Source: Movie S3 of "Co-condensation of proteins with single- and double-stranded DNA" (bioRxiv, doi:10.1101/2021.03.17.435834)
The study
The authors hold single lambda phage DNA molecules between two streptavidin-coated polystyrene beads in optical traps, add purified FUS protein, and use confocal microscopy and force control to study how FUS interacts with single- and double-stranded DNA. There are no cells.

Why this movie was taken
It is part of the tests of how FUS on DNA responds to abrupt mechanical changes. One DNA molecule is in 100 nM FUS-EGFP; the grey signal reports FUS, and the DNA itself is not labelled. The DNA lies horizontally between the beads (bead size 4 µm). In this protocol the bead-to-bead distance starts at 16 µm and is raised in 1 µm steps (at 5 µm/s) every 10 s until the molecule breaks. Beyond its contour length (about 16.5 µm) DNA is overstretched: double strands progressively convert to single strands, which unpeel from free ends and nicks. Single panel, 1 frame per second, printed clock 0 to 194 s; no scale bar is visible in the frames checked.

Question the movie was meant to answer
How is the FUS signal distributed along the DNA, and how do its position, shape and brightness change, if at all, when the DNA is lengthened in steps?

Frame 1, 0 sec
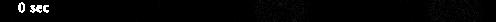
The system is one lambda DNA molecule tethered between two optically trapped beads and bathed in 100 nM FUS-EGFP. FUS is a nucleic-acid-binding protein: its RNA-recognition motif, zinc finger and RGG repeats contact nucleic acid, and its disordered, prion-like N-terminal domain supports weak FUS-FUS contacts. In other work it binds both single- and double-stranded DNA and forms condensates at high concentration. Stepwise stretching will change the substrate. Up to about 16.5 µm the DNA should be an intact duplex; beyond that, overstretching should create tense single strands and slack, unpeeled ones. The test is whether FUS distinguishes these forms, and whether it redistributes within seconds or holds its position.

At 0 s, FUS has no detectable enrichment along the DNA path: the space between the two beads is as dark as the background, and only the beads give a faint, grainy signal, perhaps from a little adsorbed FUS or from scatter. FUS may not yet have bound, may coat the duplex too thinly to detect, or the recording may have begun before the protein arrived. The gap looks only about two to three bead diameters wide, so the molecule is probably not overstretched, though the blurred bead edges make this rough. The unlabelled DNA's presence is inferred from the setup.

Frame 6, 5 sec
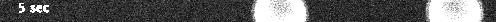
FUS-EGFP now reaches the tether. The medium is dark through 2 s, begins to glow partway through the 3 s scan, and rises across the whole field by 5 s. A spreading, uniform rise is what free FUS should give as the trapped molecule enters the protein solution, so of the earlier explanations for the dark start, late protein arrival now looks most likely; a change in excitation or detection is not fully excluded.

The beads brighten much more than the medium, first as faint rims at 4 s and then to saturation at 5 s with a grainier centre. That pattern fits FUS rapidly coating the polystyrene surface, probably by nonspecific adsorption.

The DNA path still shows no line or puncta above the free-protein background. Bead spacing is unchanged, so the molecule has not been stepped yet. On unstretched duplex, FUS has therefore either barely bound within these first seconds or is too sparse to detect.

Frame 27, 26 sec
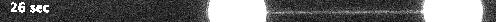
FUS now coats the duplex along its whole length. A faint, wavy FUS-EGFP line joins the beads by 6 s, one scan after none was detectable and before either bead moves. It looks partly doubled, as expected for a slack molecule drifting between scan lines. FUS therefore reaches a detectable level on duplex within about a second, so the missing line at 5 s does not mean weak affinity.

From 8 to 12 s the left bead is drawn outward at about 1 µm/s. The DNA becomes about a third longer, and its line straightens and brightens. Extension alone should dilute bound FUS per micrometre, so the gain probably reflects continued binding, less blur from thermal motion as slack is removed, or both.

From 12 to 26 s, bead spacing and line brightness hold, and the line stays thin and roughly even. FUS forms no lasting puncta, consistent with sparse binding at many sites, probably close to steady state, although exchange with free protein would be invisible. The move looks like positioning at the 16 µm starting length, just below the contour length, so this is FUS on largely double-stranded DNA.

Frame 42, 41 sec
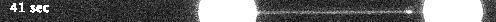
FUS now responds to the first overstretching step. Between 26 and 27 s the DNA lengthens abruptly by about 6%, as expected for 16 to 17 µm and so just past the contour length, and by 27 s FUS has gathered into one bright punctum beside the right bead. Taking the jump as 1 µm for scale, the punctum moves inward by about 0.3 µm in the next second and about 0.8 µm by 34 s, then nearly stops while bead spacing holds. The DNA between punctum and right bead carries only a weak signal, roughly half that of the coat. The duplex on the other side keeps its even coat, no dimmer per micrometre despite the extension.

This pattern fits one strand peeling from a free end at or near that bead, which in other work leaves one strand under tension and its complement relaxed [PMC4081069]. FUS probably binds the slack strand densely and gathers it into a compact cluster at the peeling front, while the tense strand left behind holds less FUS. The slowing suggests that peeling relieves tension until it balances at fixed length. A chance aggregate is possible, but appearing with the step and moving inward argue against it.

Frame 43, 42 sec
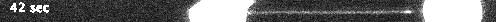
The tether has just taken its second overstretching step, caught within a single scan. The left bead jumps outward while its upper part is being imaged and has just settled as the tether is scanned, so FUS appears here only a fraction of a second after the pull. The molecule is about 6% longer, matching another 1 µm. The step comes 15 s after the first by the printed clock, rather than the protocol's 10 s.

The FUS cluster stays almost where it was, and the weakly coated stretch between it and the right bead is barely longer. Nearly all of the new length therefore lies in the FUS-coated segment, which stays continuous. That segment probably first extends by going into an overstretched form, with peeling to follow more slowly, as after the first step.

The punctum is less compact, with a short tail pointing away from the right bead. This could be FUS beginning to follow the peeling front inward, but motion during the scan or noise could also produce it. FUS beside the left bead may be slightly brighter, but no separate second cluster can be resolved from the bead's glare.

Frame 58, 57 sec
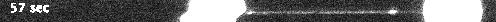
The DNA relaxes by peeling after the second step, and FUS follows the front. With bead spacing held, the cluster near the right bead moves inward about 1.5 µm, two-thirds of it by 47 s, then only creeps. This fast-then-slow retreat supports tension-driven unpeeling, and suggests the short tail at 42 s was the front starting to move. The cluster ends somewhat larger, as expected if it gathers the newly released strand.

A second FUS cluster is resolved by 43 s, about half a micrometre from the left bead, and holds there through 56 s. It probably marks the other strand peeling from its own free end, stalled early, perhaps by stable local sequence. A nick or an aggregate cannot be excluded.

The tense strand behind the right cluster carries a continuous FUS line about half as bright as the coated duplex, so FUS binds tense strand too, only more thinly. At 57 s the left bead jumps outward mid-scan, starting the third step; most of that move comes after the tether is scanned, so the response is not yet readable.

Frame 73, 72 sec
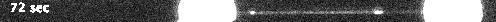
The third step makes the DNA peel from both ends, and a FUS cluster rides each front. The left bead moves outward by 1 µm and then holds. The left cluster is first carried outward with it by about half a micrometre at 58 s, then returns inward to about where it began by 61 to 62 s with the bead already still. It stops about 1.2 µm from the bead and is brighter. Its earlier stall was therefore temporary, and peeling from a second free end now looks likelier than an aggregate.

The right cluster is about half again as long at 58 s, because its leading edge jumps inward before its trailing edge follows. It is compact again by about 60 s. It retreats about 1.5 µm in all, more than half by 60 s, then creeps on to 72 s, so peeling probably slows as tension falls.

The coated segment between the fronts shortens by roughly 11% although the tether is longer, as expected if duplex is being consumed. It remains continuous, with a weaker FUS line on the DNA outside each cluster. This favours slack, unpeeled strand over tense strand as the densely bound substrate. The last scan lines at 72 s hint at the next step starting.

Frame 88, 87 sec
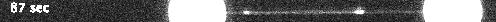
The fourth step drives peeling mainly from the right end, and FUS condenses onto the newly freed strand over several seconds. By 73 s the left bead has moved outward 1 µm, lengthening the DNA by about 5%, and then holds. By 74 s the right cluster has stretched to about twice its length, from 1.0 to 1.9 µm: its leading edge has jumped inward while its trailing edge has barely moved. The leading edge creeps on until about 79 s. The trailing edge then catches up, about three-quarters of the way by 80 s, leaving a compact cluster about 1.9 µm further inward.

The likely reading is that a burst of peeling releases slack strand faster than it can be gathered. FUS coats it within a second or two, then FUS-FUS contacts, perhaps helped by the strand's recoil, pull it together. A cluster that elongates and then rounds up over seconds behaves like a viscous or viscoelastic condensate. Bead spacing is fixed, so scan motion cannot explain this slow compaction.

The left cluster follows its bead outward part of the way and then holds, its gap growing only about 0.3 µm, so that front is probably paused. The coated segment shortens by about 12%.

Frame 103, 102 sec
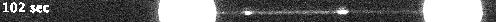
The fifth step makes both fronts peel, and the right front repeats the burst-then-condense sequence of the fourth. The DNA is 1 µm, or about 5%, longer by 88 s and then holds. By 90 s the right cluster is about twice its length, with its leading edge about 1.3 µm inward and its trailing edge barely moved; the trailing edge catches up by about 97 s. This repeat supports fast release of slack strand, followed by slower gathering through FUS-FUS contacts, strand recoil or both.

The left cluster is first carried outward by about 0.9 µm at 88 s, almost as far as its bead, then retreats inward by about as much until 97 s with the bead still. Its gap to the bead grows about 1.1 µm, so the pause at that front has ended.

The FUS-coated segment shortens by about 18% but stays continuous. The tense DNA outside the clusters keeps a weaker FUS line. Between 97 and 102 s little moves, suggesting tension has again fallen close to balance.

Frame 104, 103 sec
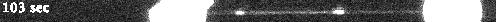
The tether has just taken its sixth step, caught before much peeling can show. The left bead jumps outward while its upper part is being scanned and has settled before the scan reaches the tether, so FUS appears here a fraction of a second after the pull. The molecule is 1 µm, or nearly 5%, longer.

Both FUS clusters are carried toward the moving bead, the left one about 0.9 µm and the right one about half as far. The FUS-coated segment and the tense DNA behind the right cluster each lengthen by roughly 4%; the short tense stretch beside the left bead changes too little to measure. This sharing suggests that the whole tether first stretches with the clusters riding on it, unlike the second step, when nearly all the extension fell in the coated segment. There is probably now enough tense single strand to share the strain.

The right cluster is only about 0.2 µm longer, not nearly doubled as it was about 2 s into the last two steps, so the main burst of peeling probably lags the pull. Slight early peeling could be hidden in its shift. The coated segment remains continuous.

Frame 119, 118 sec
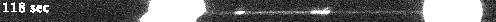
The sixth step makes the DNA peel mainly from the right end, and this time FUS does not finish condensing the freed strand before the next pull. By 106 s, with bead spacing steady, the right cluster has grown from 1.3 to 2.2 µm: its leading edge is about 1 µm further inward and its trailing edge has barely moved. The trailing edge then retreats by about 1.1 µm through 117 s, but the leading edge keeps advancing more slowly by about as much, so the cluster stays about 2.2 µm long. Peeling probably continues to feed slack strand in while FUS-FUS contacts and strand recoil gather it. A larger, more draggy mass could also slow compaction.

The left cluster shifts inward by only about 0.3 µm and then holds, another pause at that front. The FUS-coated segment shortens by roughly a quarter, yet stays continuous, as expected for duplex being consumed. At 118 s the seventh step has only begun as the scan crosses the tether, so its effect is not yet readable.

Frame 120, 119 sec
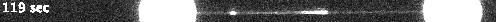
The seventh step has now pulled the tether out, with at most a little fresh peeling so far. The left bead settles 1 µm further out than before the step, lengthening the DNA by about 4 to 5%, while the left FUS cluster is carried outward about 0.8 to 1 µm and stays compact, with little sign of new peeling there.

The right cluster has lengthened by about 0.4 µm, from 2.3 to 2.7 µm. Its trailing edge has moved about 0.5 µm toward the moving bead, close to what a cluster near mid-tether should do if simply carried on an evenly stretching molecule. Its leading edge has moved about 0.9 µm, more than carriage explains. Fresh slack strand may therefore be entering and being coated by FUS at the front, but pulling-out of the already loose cluster would look much the same.

The coated segment keeps about the same length despite the pull, which allows a small loss of duplex offset by stretch. Seen about a second after the pull, against a fraction of a second for the sixth step, this hints that peeling starts within that time but does not fix the lag.

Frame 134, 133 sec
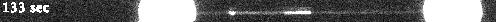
Peeling continues at the right front after the seventh step. Newly freed strand enters the FUS cluster while older strand is drawn forward, so the cluster travels inward without becoming compact. With bead spacing held, its leading edge advances about 0.6 µm by 121 s while the trailing edge barely moves, lengthening it to about 3.2 µm. The trailing edge then retreats through 133 s as the leading edge advances more slowly. Both have moved about 1.7 µm, leaving the cluster near its 119 s length, about 2.7 µm.

Incomplete condensation was therefore not peculiar to the sixth step. FUS-FUS contacts and strand recoil probably still gather strand, but a longer, more draggy FUS-coated strand may take longer to pull in than the pause between steps allows.

The left cluster stays compact and almost motionless, so that front remains paused. The coated segment shortens by about a quarter but stays continuous, while the lengthening tense DNA behind the right cluster carries about half as much FUS signal per micrometre, again pointing to slack strand as the densely bound form.

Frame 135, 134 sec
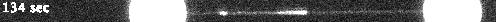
The eighth step has just stretched the tether, mostly before any large burst of peeling. The left bead has moved outward by 1 µm and already looks settled as it is scanned, lengthening the DNA by about 4%. The left FUS cluster travels with it almost exactly, keeping its gap to the bead, so that front shows no new peeling.

The coated segment and the tense DNA behind the right cluster each lengthen by roughly 4 to 5%, as when the sixth step was caught early: the clusters ride on a molecule that first stretches along its length. The right cluster's trailing edge is carried toward the moving bead by about 0.4 µm, and its leading edge by about 0.6 µm. This slight lengthening, with a fainter taper at the leading end, could mean a little fresh strand is being released and coated, but it is close to measurement error and to what plain stretching would give. The main burst of peeling therefore again follows the pull rather than coinciding with it.

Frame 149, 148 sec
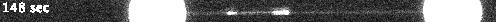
The eighth step makes both fronts peel, and this time FUS largely condenses the right-hand strand. With bead spacing held, the right cluster first lengthens to about 3.4 µm by 136 s, as its leading edge advances slightly and its trailing edge barely moves. Its front has almost stalled by about 138 s, while its trailing edge retreats steadily at roughly 0.17 µm/s. By 148 s the cluster is only about 1.7 µm long, half its peak length.

Once little new strand enters, gathering by FUS-FUS contacts, strand recoil or both can catch up. The loose cluster after the sixth and seventh steps was therefore probably due more to continued feeding than to drag from its size.

The left front ends its pause: its cluster elongates inward, its outer edge follows, and it travels about 0.8 µm, becoming slightly longer. The coated segment between the clusters shortens by nearly 30% but stays continuous, as expected for duplex consumed from both ends.

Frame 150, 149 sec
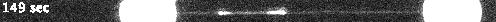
The ninth step has just stretched the tether, and both peeling fronts may already be releasing strand. The left bead has moved outward by 1 µm, lengthening the DNA by about 4%. The left FUS cluster's outer edge is carried outward nearly as far, keeping its gap to the bead, while the right cluster moves the same way about half as much. The clusters are therefore again riding on a molecule that first extends along its length.

Each cluster now has a fainter taper pointing into the FUS-coated segment, most clearly the left one. Tapers on the duplex-facing sides are what newly freed strand, quickly coated by FUS, should produce; pulling out of already gathered strand is also possible, and the lengthening is only 0.2 to 0.3 µm. The coated segment remains continuous, and the tense DNA outside keeps its weaker FUS line. The molecule has not broken.

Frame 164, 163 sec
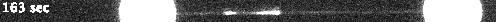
The ninth step makes the DNA peel from both ends, and the early tapers were probably the start of that release. With bead spacing held, the left front advances about 0.6 µm: its FUS cluster first extends inward, then its outer edge follows, leaving it almost still from about 158 s.

The right cluster's leading edge moves inward about 1.1 µm by 158 s and then stalls, while its trailing edge lags. The cluster therefore grows from about 1.9 to 2.7 µm and shortens to about 2.4 µm by 163 s. This again fits release outpacing gathering, with condensation beginning once the front stops, though here it remains incomplete. Its trailing end stays thicker, with a faint signal off the DNA axis, perhaps older, slack FUS-coated strand protruding sideways.

The FUS-coated segment shortens by about 40%, the largest fractional loss so far, partly because so little duplex remains. It stays faintly continuous, and the tether is intact.

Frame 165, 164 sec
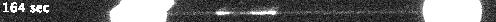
The tenth step has just stretched the tether, and by now most of the lengthening tether is tense single-stranded DNA rather than duplex. The left bead jumps outward while its upper part is being scanned and has all but settled by the tether line, 1 µm further out, so the molecule is about 4% longer and FUS appears a fraction of a second after the pull. The left FUS cluster is carried nearly as far and the right one about half as far, as expected if the clusters ride on a molecule that first extends along its length.

The short coated segment between the clusters, roughly 2 µm, hardly changes. The added length lies mostly in the weakly coated tense strand on either side, with a little in the clusters themselves. Both clusters extend by 0.1 to 0.2 µm, which could be early release of strand or pulling-out of gathered strand, but is near measurement error. A large burst of peeling has not yet appeared, and the molecule remains unbroken.

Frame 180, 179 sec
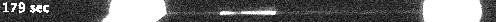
The tenth step makes the DNA peel from both ends, leaving little duplex between the fronts. With bead spacing held, the right cluster's leading edge advances about 1 µm, half or more of it by about 169 s and then at a crawl. The left front advances about half a micrometre by then and stalls, and its cluster's outer edge follows only after about 175 s, leaving it compact. The coated segment shrinks from about 2.2 to 0.8 µm.

The right cluster behaves differently this time: its trailing edge does not retreat, so it grows to about 3.5 µm. Even slow feeding no longer lets gathering catch up. FUS-FUS contacts may now hold the older strand in place, perhaps to the tense strand beneath, or its recoil may be weaker; size and drag regain some weight as an explanation.

If the beads hold opposite strands, this short duplex is probably what keeps the tether together. At 179 s the eleventh step begins after the tether is scanned, so its effect is not yet visible.

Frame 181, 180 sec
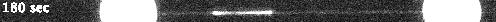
The eleventh step has just stretched the tether, and the two FUS clusters are running together. The left bead has settled 1 µm further out, lengthening the molecule by nearly 4%. The weakly coated tense strands outside the clusters lengthen by roughly 2 to 3%, so the clusters again ride outward on an extending molecule.

The gap between the clusters is filling with FUS: its dimmest point is now brighter than the ordinary duplex coat, but a narrow, dimmer waist still separates the two ends. Both fronts, or the right one alone, have probably peeled into the last visible duplex, with FUS quickly coating the freed strand. Pulling gathered FUS-coated strand out over the gap would look similar.

The tether has not broken. A short duplex may remain at the waist or hidden under the bright signal, FUS contacts between the strands may carry load, or one unbroken strand may link both beads. In that last case, the duplex would not be needed to hold the tether, as I suggested at 179 s.

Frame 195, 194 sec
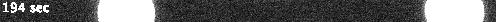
The tether fails at about 189 s, with the beads still held after the eleventh step. It is intact at 188 s, and the beads spring outward during the first lines of the 189 s scan. By the time that scan reaches the DNA, the FUS cluster and both weakly coated tense strands have gone. Each bead shifts about 0.2 µm outward. A normal step moves mainly the left bead, so this two-sided recoil fits the beads springing back to their trap centres as tension is lost. The broken ends probably retracted to the beads, carrying FUS into their saturated signal; no free FUS condensate remains in view.

Before failing, the clusters merge fully: the dim waist fills by 182 s, leaving one even cluster. It shortens from about 6 to 5 µm by 188 s. Its left edge moves inward about 0.7 µm and its right edge about 0.3 µm, so FUS was still gathering slack strand.

Failure about 9 s after the pull suggests gradual peeling of a last hidden duplex, or slow yielding of FUS contacts bridging two strands. Rupture of a continuous strand or a bead attachment remains possible. Through 194 s, no tether re-forms.

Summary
One lambda DNA molecule serves as a changing substrate for FUS-EGFP: pulling turns duplex into tense single strand plus slack, unpeeled strand, and FUS distribution reports the conversion. Protein appears to arrive at 3-5 s. FUS is detectable on the slack duplex by 6 s, and by 12-26 s coats it thinly and evenly. The first 1 µm step past the contour length (26-27 s) produces a bright FUS cluster near the right bead; a second is clear near the left bead by 43 s. Ten more steps follow, about 15 s apart by the printed clock; the protocol gives 10 s, so absolute rates carry that uncertainty. In later steps the molecule first extends, carrying the clusters outward. Then, at fixed length, one or both clusters move inward, fast and then slowly, probably as peeling relieves tension. The coated duplex between them shrinks, while lengthening tense strand outside carries about half as much FUS per micrometre. The clusters start to run together at 180 s, are one by 182 s, and the tether fails at 189 s. DNA state is inferred, because DNA is unlabelled and no force is shown.

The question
The movie answers this clearly for FUS distribution, but only partly for mechanism. FUS is a faint, continuous coat on DNA that is not overstretched (12-26 s). Stepwise lengthening adds one, then two bright clusters, with a coated segment between them and a weaker but continuous line on DNA outside (57, 118, 149 s). After steps, clusters are carried outward, then move inward. The right one's leading edge moves first and its trailing edge follows over seconds, so it lengthens and then shortens, from 3.4 to 1.7 µm at 136-148 s. This is what a viscous or viscoelastic FUS-DNA condensate would do, although continued peeling also shapes it, and compaction is incomplete after some steps (118, 133, 179 s). Clusters generally become larger as more strand is released, and FUS signal on the whole tether nearly doubles between 12-26 and 183-187 s, a minimum because cluster cores are clipped. All tether signal is gone by 189 s. One molecule cannot show reproducibility, but Movie S2 of the same study shows clusters shrinking and vanishing when the beads are brought together and returning on re-stretching, as expected if slack strand re-anneals and displaces FUS.

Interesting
1. Freed strand is coated within about 1-2 s but gathered over several seconds (72-87, 134-148 s). FUS-FUS contacts through its self-adhesive prion-like domain [PMC10183042] may condense it, with strand recoil helping. The delay is well supported, its cause less so. Compare FUS lacking that domain, and a non-condensing single-strand binder such as RPA, while recording force.

2. The fronts advance unequally and pause, especially the left one (102-134 s). Stable sequence, or FUS itself, could stall peeling. The pauses are clear, their cause a guess. Align pause sites across many molecules with the lambda map, reverse the DNA's orientation and vary FUS concentration.

3. The tether survives about 9 s after its last pull, with merged FUS still compacting. Hidden duplex, FUS bridging two strands or a continuous strand could carry the load. In Movie S1 the tether also fails soon after two facing clusters nearly meet, while an earlier merger near its left bead does not break it; this fits loss of the last duplex between strands held by opposite beads. Confidence in FUS bridging is low. Compare lifetime and breaking force with and without FUS, using DNA with known strand attachments.

